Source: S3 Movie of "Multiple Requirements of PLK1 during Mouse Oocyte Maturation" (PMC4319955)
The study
The authors block PLK1 with the small-molecule inhibitor BI2536 in living mouse oocytes, which lack centrioles, and use live imaging and immunostaining to test what the kinase does during meiotic maturation.

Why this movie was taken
It follows microtubules and chromosomes through meiosis I with and without PLK1 activity. Two oocytes are shown side by side: left, control (DMSO); right, 100 nM BI2536. Green is EGFP-MAP4, which marks microtubules; red is H2B-mCherry, which marks chromosomes. Both were introduced by mRNA microinjection. Each frame is a maximum intensity projection of a confocal stack; the recorded volume was kept centred on the chromosomes, so the whole oocyte is not shown. The clock (hh:mm:ss) counts from nuclear envelope breakdown and runs from about 10 min before it to about 7 h 25 min after it; 47 frames, about 10 min apart. Scale bar 10 µm.

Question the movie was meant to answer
How do the microtubules and the chromosomes behave over this period, and does the inhibitor-treated oocyte differ from the control?

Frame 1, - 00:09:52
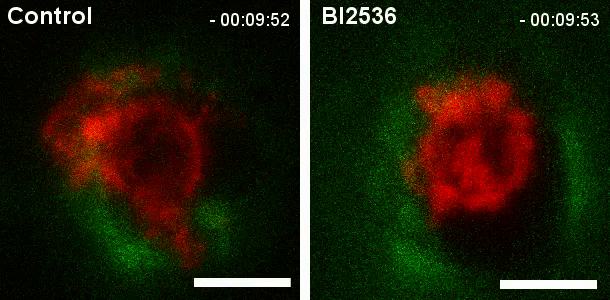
Mouse oocytes enter meiosis I without centrioles, so they must build a spindle from many acentriolar microtubule-organising centres (MTOCs). In other work PLK1 first loosens the MTOCs, dynein stretches them into ribbons along the nuclear envelope, where most begin to fragment, and kinesin-5 (KIF11) fragments them further after nuclear envelope breakdown (NEBD), before they regroup into two poles (PMC4501430). Kinetochores bind and align the bivalents over hours, and the anaphase-promoting complex (APC/C) then triggers cohesin cleavage so homologues separate and one set leaves in a polar body. PLK1 is implicated in MTOC reorganisation, kinetochore attachment and APC/C activation; BI2536 tests which of these steps need it here.

Both oocytes are still in late prophase, with the nucleus (germinal vesicle) apparently intact. H2B marks chromatin wrapped as a shell around a dark, round nucleolus, with strands reaching outward into the nucleoplasm; this is the surrounded-nucleolus arrangement typical of fully grown, competent oocytes. MAP4 is largely kept out of the nuclear space, and its diffuse signal is strongest in patches beside the nucleus, probably microtubules near perinuclear MTOCs. No spindle exists yet. The chromatin looks more compact in the treated oocyte, but this could be variation between cells or a different viewing angle, so both start from essentially the same stage.

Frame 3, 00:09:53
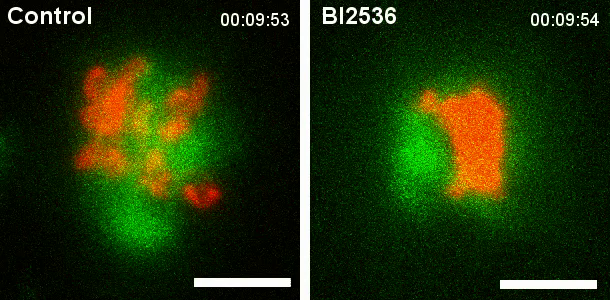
Both oocytes have now broken down the nuclear envelope and left prophase, so this PLK1 block does not prevent NEBD; a delay would be hidden, because each clock starts at that oocyte's own NEBD. The chromatin shell around the nucleolus is gone in each, and MAP4 has reached the former nuclear space; in the treated oocyte a dark pocket beside the chromatin has filled in.

The chromosomes now differ sharply. The control begins to loosen its chromatin into rod- or ring-like bivalents spread over a wide area, though many still touch, with MAP4-rich patches among and beside them, probably microtubules growing from several MTOCs. The treated oocyte has drawn its chromatin into one dense block with few distinct bivalents, while MAP4 gathers mainly in a single patch alongside. The bright signal and projection could hide some boundaries.

In other work, PLK1-inhibited oocytes keep unfragmented MTOCs and leave chromosomes clumped toward the microtubule ends of a single pole (PMC4501430), so failed MTOC dispersal would explain both features; altered condensation is a second possibility. The compactness noted before NEBD may have been an early drug effect, since a companion BI2536 oocyte also collapses its chromatin while its nucleus still excludes dextran.

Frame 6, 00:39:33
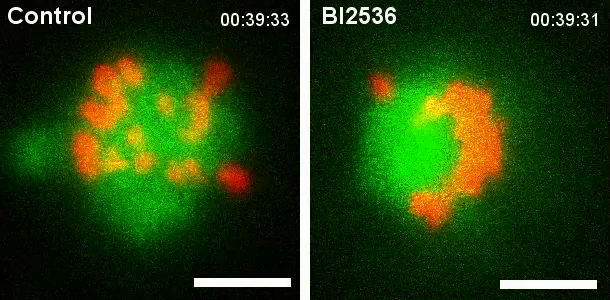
Both oocytes are now building a microtubule mass, so nucleation and growth do not need full PLK1 activity here; how the mass is organised differs. In the control, the separate MAP4 patches merge into one broad ball, while the bivalents shorten into compact bodies, many of them towards its edge and some still touching. In other work, chromosome arms are pushed to the surface of such a ball before they congress, probably by chromokinesins. A separate MAP4 focus moves in from the cytoplasm, probably an MTOC being drawn towards the ball.

In the treated oocyte, the single patch steadily enlarges and brightens, and the chromatin block bends around it into a crescent. One chromosome-sized body has detached and sits across the mass, and a lump is loosening at the opposite end. Microtubules are therefore probably moving chromosomes, and the block is not wholly fused. The one-sided array resembles the transient monopolar spindle that unfragmented, clustered MTOCs seed in nearly all PLK1-inhibited oocytes elsewhere (PMC4501430), though MTOCs are unlabelled here. The control has no clear poles yet.

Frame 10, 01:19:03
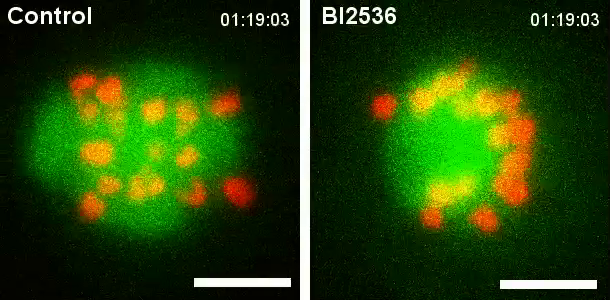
The treated oocyte is now beginning a step the control largely completed within about an hour of NEBD: its chromatin block opens into separate bodies. The crescent first thins and lengthens around the MAP4 mass, then gaps appear after about an hour, leaving chromosome-sized pieces and several clumps around most of the mass. Separation of the bivalents is therefore late, not blocked, matching the delayed individualisation reported in other PLK1-inhibited oocytes (PMC4501430). The growing microtubules probably spread the chromosomes outward, perhaps through chromokinesins on their arms. The mass stays compact, round and brightest at its core, as expected if MTOCs remain clustered there, though MTOCs are unlabelled.

In the control, the cytoplasmic MAP4 focus grows, reaches the ball and merges with it, which supports capture of an outlying MTOC. The mass becomes longer on that axis, but mainly by this addition, so it need not yet be bipolar. The clustered bivalents separate further, and neither oocyte has a metaphase plate.

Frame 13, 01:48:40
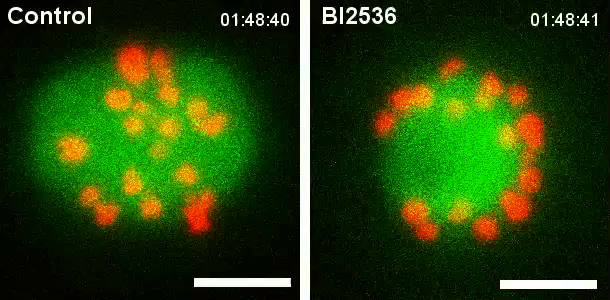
The control is now moving from a ball towards a bipolar spindle, while the treated oocyte stays round. In the control, the captured MAP4 lobe blends in and the mass becomes a smooth oval. Bivalents at its ends and sides shift into a loose band across the long axis, apart from one nearer an end. This supports elongation as real axis formation, probably by kinesin-5 sliding microtubules and MTOCs sorting to two sides. The band resembles the prometaphase belt described in other work, but is not yet a tight plate.

The treated oocyte completes its late chromosome separation: the remaining clumps resolve into mostly discrete bodies, and the outlying one is drawn back to the mass. They form an arc, open on one side, with few over the centre. A full shell would place more there, so this may be a belt seen end-on, and viewing angle could hide some elongation. The still-bright, off-centre MAP4 core nevertheless fits clustered MTOCs that have not split into poles.

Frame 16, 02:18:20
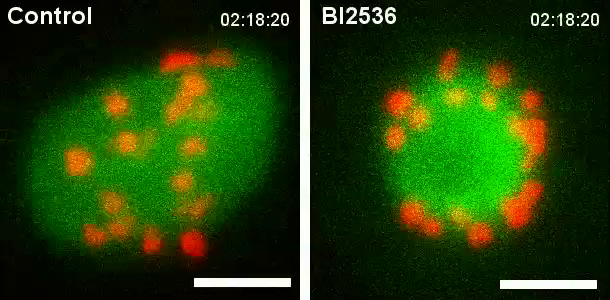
The control is lengthening its spindle well before it aligns its chromosomes. The MAP4 mass stretches steadily from roughly 23 to 28 µm along a tilting axis with little widening, which strengthens the case for true bipolar elongation, probably kinesin-5 sliding antiparallel microtubules. Its MAP4 signal also dims, perhaps as the microtubules spread through a larger volume.

The bivalents do not tighten into a plate, so the band I described was not a steady step towards one. They spread along the axis into two loose files, with the outlying bivalent still off to one side. This is not anaphase: the bodies are neither clearly doubled nor halved. More likely, kinetochore attachments are still unstable and bivalents shift between poles; in other work, stable biorientation takes hours.

The treated oocyte barely changes. Its bivalents jostle but keep the same open arc around a round mass, whose brightest MAP4 stays on one side. Microtubules persist without forming an evident axis, so pole separation lags the control; whether it is stopped or only slow cannot be told yet. In other work the monopolar phase after PLK1 inhibition is prolonged but transient (PMC4501430).

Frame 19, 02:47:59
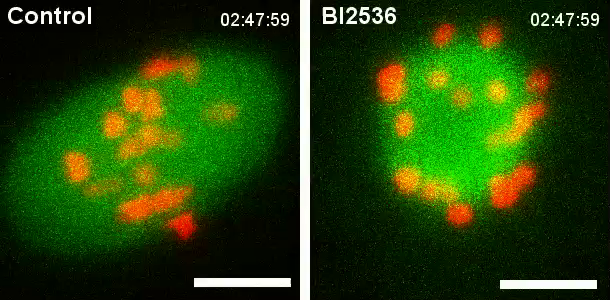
The control is now gathering its bivalents towards the middle of a spindle that already has a clear axis. The MAP4 mass lengthens to roughly 31 µm and narrows slightly, while the two loose files merge into one slanted band across it; one bivalent still lags on each side. Several bodies near the band's edges and centre look stretched along the spindle axis, probably because their homologous kinetochores are being pulled towards opposite poles, although overlapping neighbours could look similar. Congression therefore seems to follow elongation, but no tight plate exists yet.

The treated oocyte keeps a rounded microtubule mass with its bivalents mainly at the rim, so it is still active but not congressing. A few bivalents slide inward over the mass, the gap in the arc narrows, and MAP4 becomes less one-sided. This could be redistribution over a ball or a belt tilting into view. The spreading MAP4 slightly weakens my case for a fixed, clustered core, but still shows no clear pair of poles.

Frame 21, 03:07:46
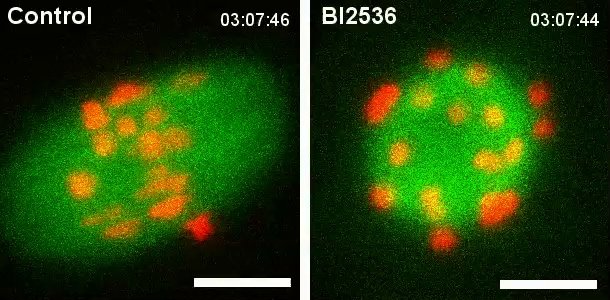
The control is still correcting bivalent positions on a spindle whose length has roughly levelled off, though one end meets the frame edge. The bivalent lagging toward one pole probably rejoins the group, leaving that half-spindle clearer. Others drift toward the opposite pole, so the band stays broad and congression is not simply one-way. More bivalents now lie stretched along the spindle axis, which strengthens the case for tension between homologous kinetochores, while rounder neighbours may not yet be stably bioriented. One bivalent remains just outside the spindle's flank.

In the treated oocyte, the microtubule ball widens slightly and stays round. One bivalent moves inward from the rim, and a chain along the side loosens into separate bodies, leaving many over the ball's face and some beyond its edge. This spread favours a shell over the end-on belt I considered. Most single bivalents look rounded, without shared orientation, as expected if they lack opposing poleward pull, although a tilted axis could hide stretching.

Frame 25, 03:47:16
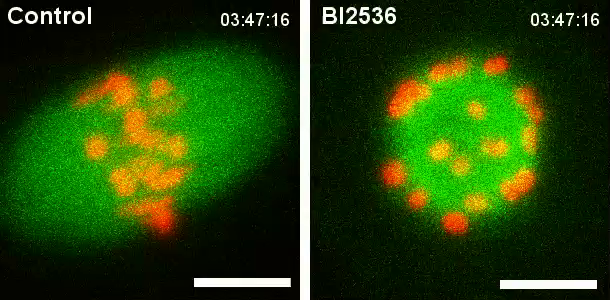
The control is now bringing in its outlying bivalents, so kinetochore capture and error correction are overtaking the drift toward the poles. The bivalent outside the spindle's flank stays put for about 20 min, then moves to the edge and joins the band, probably after microtubules capture it. One drifting toward a pole rejoins early, leaving two laggards in the same half-spindle; one of these reaches the band by the end, while the other has come closer but still trails. The opposite half stays clear. Several bivalents remain stretched along the axis. Spindle length hardly changes, so this is alignment on an established spindle; the band is still ragged.

The treated oocyte's microtubule ball shrinks from about 17 to 16 µm, reversing its slight widening, and its outer bivalents draw in against it. Several shift from the ball's face to its rim, others inward, without a common axis. They are probably tethered to microtubules but not bioriented. MAP4 is no longer brightest at the core, which weakens my idea of centrally clustered MTOCs, yet no pair of poles appears.

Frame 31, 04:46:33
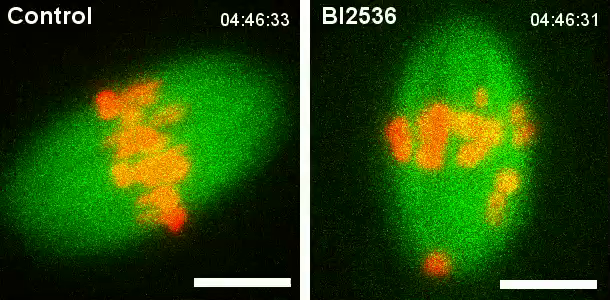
The treated oocyte now shows a bipolar-looking spindle, so its poles were late rather than unable to separate. Its round MAP4 mass, about 16 µm across at 03:47, lengthens to roughly 18 µm by 04:07 and 25-26 µm by 04:46, while its width stays near 15 µm. Meanwhile the ring of bivalents flattens into a ragged band: flank bivalents stay at the flanks, while others fold toward the middle. In other work a PLK1-inhibited monopole eventually splits and a second pole forms late (PMC4501430), and MAP4 dims here as the mass lengthens, as it did in the control, so real elongation is likely, probably by kinesin-5. An already bipolar spindle tilting from end-on into side view could contribute. One bivalent stays near a pole and two trail in that half, so alignment is incomplete. Some bodies look stretched along the axis, hinting at kinetochore tension.

The control tightens its band without lengthening its spindle. Its trailing bivalent joins by about 04:26, while another slips out at the band's edge, then edges back, probably through error correction. Neither oocyte has entered anaphase.

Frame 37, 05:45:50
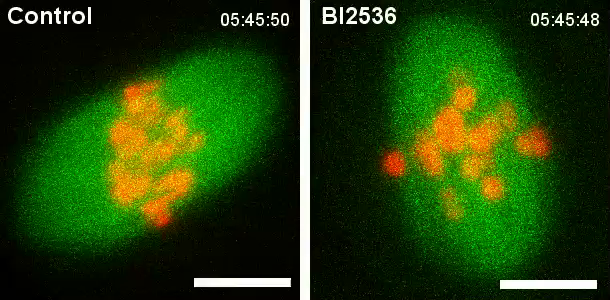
The treated oocyte can still congress bivalents without full PLK1 activity, but it does not hold them in alignment. Its polar bivalent waits near the pole until about 05:06, then travels roughly 10 µm to the band's edge by 05:36, fastest after 05:16, probably carried by a kinetochore motor such as CENP-E. Only one of the two trailing bivalents joins, by about 05:06; the other stays several micrometres off the band throughout. The main band is tightest around 05:06–05:16. It then loosens: bivalents scatter along the axis, many look round, and one stays just beyond the spindle flank. Weak or unstable kinetochore attachments would explain this, though a tilting band could exaggerate the scatter. The spindle keeps its roughly 26 µm length, so its bipolar shape persists despite poor alignment, while MAP4 dims.

The control also loses a bivalent from its band by 04:56, but recovers it by about 05:36, consistent with error correction. Its band then broadens into two loose files without a clear gap, so I would not call anaphase yet.

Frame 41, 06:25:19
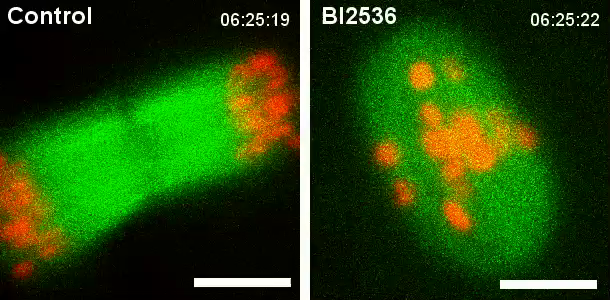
The control now completes the chromosome separation of anaphase I, while the treated oocyte remains in a prometaphase-like state. The control's spindle first shortens from about 28 to 23 µm between 05:46 and 06:15 without widening; this may be real shortening before anaphase or a tilt as the spindle shifts. Its band is still present at 06:05, with one body just off it, so its earlier two files were not anaphase. By 06:15 smaller bodies spread along the axis, and by 06:25 two sets lie at least 26 µm apart. APC/C has probably activated separase, which cleaves arm cohesin and frees homologues. The microtubules between the sets brighten with MAP4 and show a dim line at the midzone, as expected of a central spindle where antiparallel microtubules overlap; falling CDK1 activity may strengthen MAP4 binding. No polar body is visible.

The treated oocyte keeps its bipolar spindle, but alignment worsens: the outlying flank bivalent draws in, while others shift toward both poles. No coordinated separation occurs. Unstable attachments may sustain the spindle checkpoint, or APC/C activation may itself need PLK1; the movie cannot yet distinguish these.

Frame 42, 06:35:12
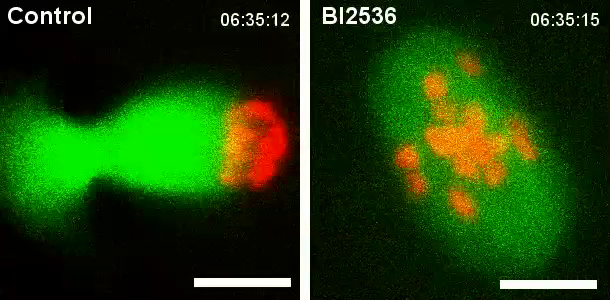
The control is now dividing its cytoplasm: within 10 minutes of chromosome separation, its central spindle pinches at the midzone from roughly 9 to 5 µm wide. The notch on both sides of this waist is probably the cleavage furrow, where RhoA-driven actomyosin squeezes the microtubule bundle between the future polar body and egg. MAP4 brightens further along the bundle until the midzone line is lost in saturated signal, which supports microtubule bundling as CDK1 activity falls. One homologue set compacts into a tight cap at the spindle end; the other is no longer in view, so I cannot tell which set will be extruded.

The treated oocyte remains in its prometaphase-like state. Its central cluster and outlying bivalents only jostle, and its MAP4 neither brightens nor forms a midzone. With neither chromosome separation nor spindle remodelling, the block probably lies before anaphase onset, consistent with low APC/C activity, rather than in chromosome movement alone.

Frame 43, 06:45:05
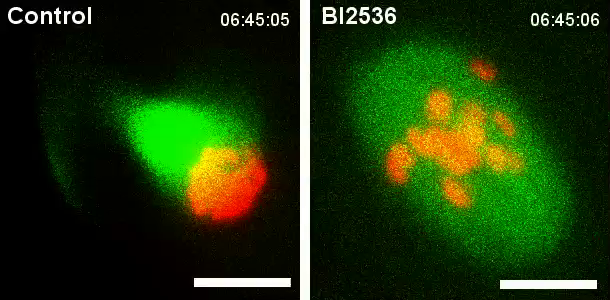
The control keeps constricting the link between its two spindle halves. The pinched MAP4 bundle now shows as a cone beside one homologue set, tapering away from it, and the rest of the bridge and the opposite half are out of view. The furrow is probably still narrowing the waist, but whether the bridge persists cannot be judged, because the division axis has turned and the far half may simply lie outside the recorded volume. The homologue set changes from a cap into a rounded clump about 8 µm across and shows no decondensation, as expected of an oocyte that goes to meiosis II without rebuilding a nucleus. A faint curved MAP4 rim beyond the cone is probably a cell border, with signal-free space outside it, though whether of polar body or egg is unclear.

The treated oocyte keeps its bipolar spindle and loses ground: one bivalent drifts just outside the flank, while the central cluster stays together. With no separation or midzone, unstable attachments probably persist about 30 minutes after the control entered anaphase.

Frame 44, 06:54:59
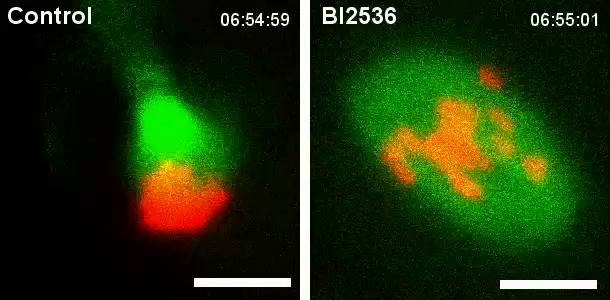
The control still joins its two halves: as the division axis turns, a dim MAP4 stalk comes into view, running from the bright cone away from the visible homologue set. The stalk is probably the microtubule bridge through the furrow, although it could be cytoplasm and does not rule out abscission. The brightest part of the cone shrinks from roughly 9 to 7 µm and lies slightly farther from the chromosomes than before, so the densest microtubules are probably those of the central spindle, near the waist, rather than ones gathering on the chromosomes; the change of view could account for part of the shortening. The clump stays dense, with one lobe loosening at its side, so there is still no sign of a nucleus re-forming.

The treated oocyte still reshuffles its bivalents without separating homologues. One bivalent joins the central cluster, another slips about 3 µm toward a pole, and the flank bivalent stays at the spindle edge. The spindle remains bipolar with no midzone, as expected if attachments are unstable and APC/C activity stays low.

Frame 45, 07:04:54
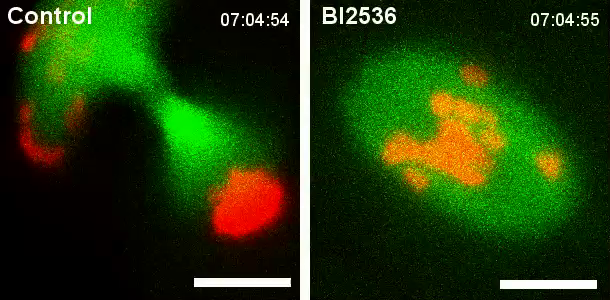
The control's two homologue sets now look different, because the second set is back in view. One is still a dense, smooth clump, while the other appears as separate chromosome-sized bodies around the edge of a broad MAP4 mass. That mass is brightest toward the neck between the two halves, so it is more likely the other half of the central spindle than a new microtubule array. Which set will go to the polar body is not clear, because cell borders are too faint.

A tapering MAP4 neck joins the two halves, probably as a midbody bridge, and abscission is not evident. The bright cone now lies clear of the clump, nearer the neck, which fits central-spindle microtubules gathering toward the midzone; the turning view could exaggerate the gap.

The treated oocyte keeps its bipolar spindle. A few bivalents merge with the central cluster while another edges poleward; without homologue separation, the pre-anaphase block persists.

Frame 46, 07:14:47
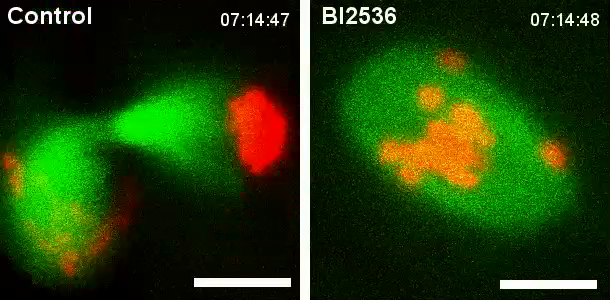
The control keeps its two halves linked about an hour after anaphase began. A thin, dim MAP4 neck still joins the saturated cone to the other half, so the bridge persists and abscission remains unproven. The dense homologue set now looks like a plate, roughly 6 by 9 µm, set across the cone's axis, with microtubules fanning toward it. Microtubules may be aligning these chromosomes, though the whole pair has turned and the clump may simply be edge-on. The other set stays dispersed along the sides and far end of a MAP4 mass that now appears as a compact oval, still joined to the neck. The sets therefore keep different compaction, but neither can be assigned to the egg or shown to be building a meiosis II spindle.

The treated oocyte still exchanges bivalents between its central cluster and the spindle periphery: one detaches, several neighbours pack in, and two outliers reach the edge. Its bipolar spindle shows no anaphase or midzone, so the pre-anaphase block continues.

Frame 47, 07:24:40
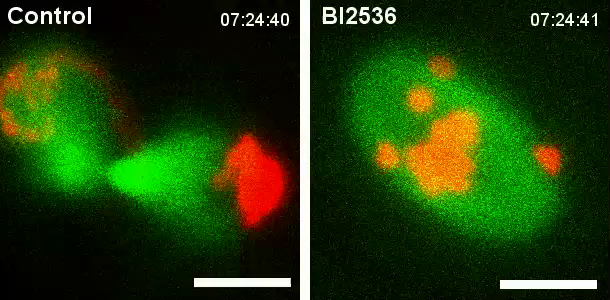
The control still links its two halves, and each now tapers toward the same thin waist. The looser set's MAP4 brightens toward the neck, opposite the saturated cone, so the pair looks like two halves of a central spindle meeting at a midbody. Abscission is still not evident. The looser chromosomes form an open ring and arc on the far side, while the dense set stays plate-like but sends a dimmer lobe toward the cone, perhaps a chromosome loosening. Neither set rebuilds a nucleus.

The treated oocyte tightens its central cluster as one body separates from its side, leaving about four outliers, including one at the flank. Its spindle stays bipolar, without anaphase, an hour after the control's. In this pair, PLK1 inhibition thus permits NEBD, microtubule assembly and eventual bipolarity, but is accompanied by late chromosome dispersal, late bipolarity and unstable alignment, and homologues do not separate within the movie. Checkpoint arrest and direct APC/C failure remain unresolved here.

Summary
Mouse oocytes build a meiotic spindle without centrioles, align their bivalents over hours, then separate homologues once APC/C triggers cohesin cleavage. Both oocytes broke down the nuclear envelope and built microtubules. The control loosened its chromatin by 00:10 and had mostly separate bivalents by about an hour, whereas the treated chromatin stayed in a block beside a one-sided array and opened mainly between about 01:00 and 02:00. The control's microtubule ball elongated from about 01:30 and levelled off near 30 µm by 02:38, before its bivalents gathered into a ragged band with repeated corrections. The treated oocyte kept a round mass until about 03:50, then showed a bipolar spindle of about 26 µm by 04:46; this fits the transient monopolar spindle, seeded by unfragmented MTOCs, described in other PLK1-inhibited oocytes (PMC4501430). Its main band was tightest around 05:06–05:16, then scattered. The control's spindle shortened to about 23 µm, entered anaphase between 06:05 and 06:15 and pinched by 06:35; its halves remained linked at 07:25. The treated oocyte never separated homologues. Unstable kinetochore attachments, low APC/C activity or both probably explain this.

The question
The movie answers clearly for this pair and only partly for PLK1 in general. The control's microtubules go from patches to a ball to a bipolar spindle; the treated oocyte's go from one patch to a round mass to a bipolar spindle more than two hours later, which reaches nearly the control's length by 05:36 (01:48 and 04:46). Control bivalents congress, then separate with central-spindle remodelling (06:15–06:45). Treated bivalents disperse late, lose alignment and remain unseparated without a midzone (06:45 and 07:24). Nuclear envelope breakdown and microtubule growth continue at this dose, but each clock starts at its own breakdown, so a delay would not show; a companion movie does show one. One oocyte per condition, tilting spindles and projection limit timing and length comparisons. This movie cannot tell checkpoint arrest from direct APC/C failure. In a companion movie, the checkpoint inhibitor reversine lets securin fall only partly under BI2536 and homologues still do not separate, which suggests both; anaphase after 07:25 is not excluded here.

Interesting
1. The treated oocyte's bivalents stay in an arc or ring around the round mass for over two hours, then form a band as it lengthens at nearly constant width. Late splitting of a single pole is the likelier reading, since its MAP4 dims during lengthening as the control's did, but an early bipolar spindle may have tilted into view. Three-dimensional axis tracking with labelled MTOCs would decide.

2. The treated oocyte aligns most bivalents, then loses them, and by 07:24 many are packed into a cluster without visible boundaries. Attachments may form but not persist, and chromosomes may become sticky. Loss of alignment is fairly secure; clumping could be overlap. Cold-stable microtubules, kinetochore tracking and BI2536 washout would test this.

3. The control's separated sets differ: one stays dense, the other forms an open ring and arc (07:05–07:24). The egg and polar body may organise chromosomes differently, but companion controls do not agree on which set loosens, and orientation could mislead, so confidence is low. Membrane labelling and whole-oocyte imaging into meiosis II would assign them.

